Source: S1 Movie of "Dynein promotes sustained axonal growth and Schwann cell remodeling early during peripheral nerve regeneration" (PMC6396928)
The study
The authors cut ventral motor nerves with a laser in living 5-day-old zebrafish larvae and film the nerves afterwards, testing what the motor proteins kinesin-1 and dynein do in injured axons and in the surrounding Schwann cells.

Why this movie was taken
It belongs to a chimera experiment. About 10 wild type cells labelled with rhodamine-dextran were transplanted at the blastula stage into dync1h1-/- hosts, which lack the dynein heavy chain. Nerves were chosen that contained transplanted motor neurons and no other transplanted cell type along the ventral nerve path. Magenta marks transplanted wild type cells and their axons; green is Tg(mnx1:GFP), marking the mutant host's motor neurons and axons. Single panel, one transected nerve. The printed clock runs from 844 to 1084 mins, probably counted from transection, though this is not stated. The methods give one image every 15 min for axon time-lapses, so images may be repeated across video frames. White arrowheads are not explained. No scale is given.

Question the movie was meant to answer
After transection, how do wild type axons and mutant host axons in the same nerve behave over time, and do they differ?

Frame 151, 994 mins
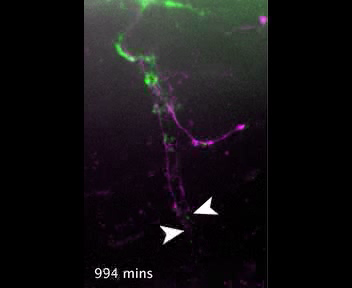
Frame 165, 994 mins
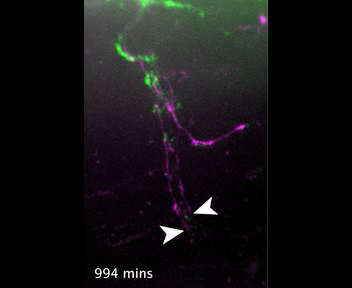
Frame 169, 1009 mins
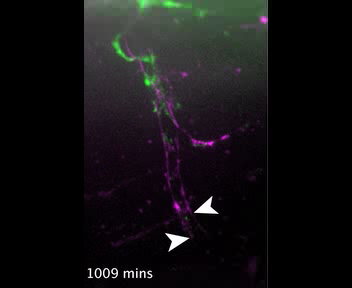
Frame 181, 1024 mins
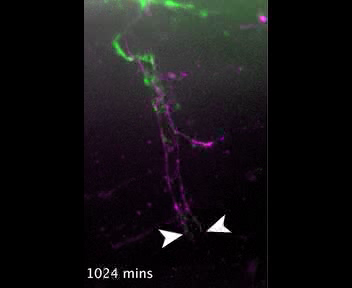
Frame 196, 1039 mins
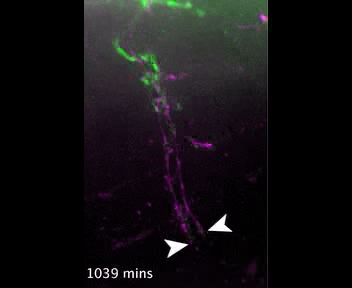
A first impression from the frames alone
Oblique wild type axon changes from a slack curve off the bundle to a straight side arm on the ventral process, so the fork appears to move ventrally. Seen: at 994 mins the oblique rhodamine axon leaves the upper bundle and curves gently to its bend. By 1024 mins the right ventral process follows the former proximal course, and the oblique branch is a short, straight fibre joining it farther ventrally. The straight geometry persists at 1054 and 1084 mins while the branch end shortens. Inference: the ventral process may have formed as a collateral of the oblique axon. Tension or shaft-to-shaft zippering could then have pulled the curve straight and moved the fork. This would be a mechanical way to convert a misdirected axon into one on the nerve path, beyond simple tip retraction. Two separate axons sliding together, or a focus change, could look the same.

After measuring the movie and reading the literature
Axon fork shifts slightly as side arm withdraws
In one regrowing fish nerve, the fork between a ventral axon process and a misdirected side arm moved about 2 µm between two images taken 15 minutes apart, but the movie cannot tell whether one branched axon changed shape or separate axons parted.

What cannot be shown comes first. This is one event in one nerve, seen in projected images 15 min apart. No test of physical connection, tension or repetition is possible with these movies, and the other five offer no comparable arm.

The nerve holds a few transplanted wild type axons regrowing in a dynein-mutant host. An oblique axon leaves the nerve path and bends away while two thin processes grow ventrally. The first reader proposed that its curved root was pulled straight and its fork moved ventrally, redirecting the axon.

The displacement is real. The right shaft above the fork lay at x 173.5-175.0 in all seven images before the shift and 167.4-169.3 in all five after; the single step between 1009 and 1024 min was 4.4 px, every other step 1.5 px or less. The kink moved about 6 px ventrally in that step. On an approximate scale this is about 2 µm. Nearby landmarks and the left process moved 1-2 px or less, although a spot on the nerve crept slowly ventrally.

The description needs correcting. The path into the oblique arm became more kinked (19-25 to 41-55 degrees). Shaft and ventral process lined up instead. The ventral process had already grown well beyond the fork by 964-979 min, so the shift cannot have put it on course.

The cause is open. In the same 15-30 min the lateral end withdrew (x 245 to 213) and an upper strand feeding the shaft faded. That would suit a junction finding a new balance, as known for cultured axons. But when the lateral end earlier extended by 31 px the shaft moved only 1.1 px, and a 17 px withdrawal at 1009 moved it 0.8 px. The correlation with strand brightness does not survive step-by-step in a cleaner window (rho 0.18).

Nor is one branched axon proven. A dim link between kink and ventral process passes a strict local test at 994 and 1009 min, but not at 934-964. Fig 3D'' shows a node with faint dots beneath it. Against this, a weak ridge remains at the old shaft position, and the paper reports one to three labelled axons per nerve. Separate axons parting is nearly as likely.

The paper prints the before and after shapes in Fig 3D-E without discussing the shift. Retraction of mistargeted regenerating axons is known. What remains is a modest single observation; single-axon membrane label, imaging every 1-2 min and cutting the arm would test it.

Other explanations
(1) Separate labelled axons parting or re-sorting, or one fading and leaving another visible, about 42%. FOR: two upper strands joined the shaft and one faded across the step; a weak ridge stays at the old position (x 172-173, y 114) at 1054-1084 beside the new one at 165-166; no link passes the strict test at 934-964; the paper reports on average 1-3 transplanted axons per nerve. AGAINST: one sharp vertex after 1024, and a clean fork in Fig 3E and E''. Dextran in a projection cannot separate branch from contact.
(2) Collateral zippered along the arm, turning a misdirected axon onto the path, about 8%. FOR: the kink moved ventrally. AGAINST: the ventral process was already far beyond the fork at 964-979, before the shift; the whole shaft moved inward together.
(3) Drift, focus or codec artefact, about 5%. FOR: z-projection unknown, heavy compression. AGAINST: stable landmarks and 5 later images.

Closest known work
Nearest opened: PMC5478281, axon shaft zippering in mouse olfactory explants; vertices move to a force balance, and breaking the balance at a branch point shifts its position and angles quickly (it cites Condron and Zinn 1997, titled on neurite tension and arbor geometry in vivo; not opened, not found). Same: a three-way junction shifts and changes angle. Differs: culture, measured forces, no injury.
PMC10464982 (opened): regenerating zebrafish fin motor axons, mistargeted fascicles retract. Same: misdirected regrowth withdraws while other growth persists. Differs: plexus, no fork movement.
PMC4699001 (search abstract only): zippering in culture.
PMC6396928 (source, opened): extensions and retractions of probing axons.
Left as new: at most one unmeasured instance of a fork shift in a regenerating nerve in vivo.

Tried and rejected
Registration by phase correlation failed (moving arrowheads and axons); fixed puncta used instead. The first link null and lateral-tip detector were contaminated and redone. The remote-null link result (above null at 964-1009) was too generous; the stricter local test keeps 994 and 1009 only. The strong shaft-strand correlation (0.96) was not kept as causal because an upper window gave no step correlation. Fits at 889 (arrowhead) and 904 (unstable) not used. Brightness was not read as dye redistribution.

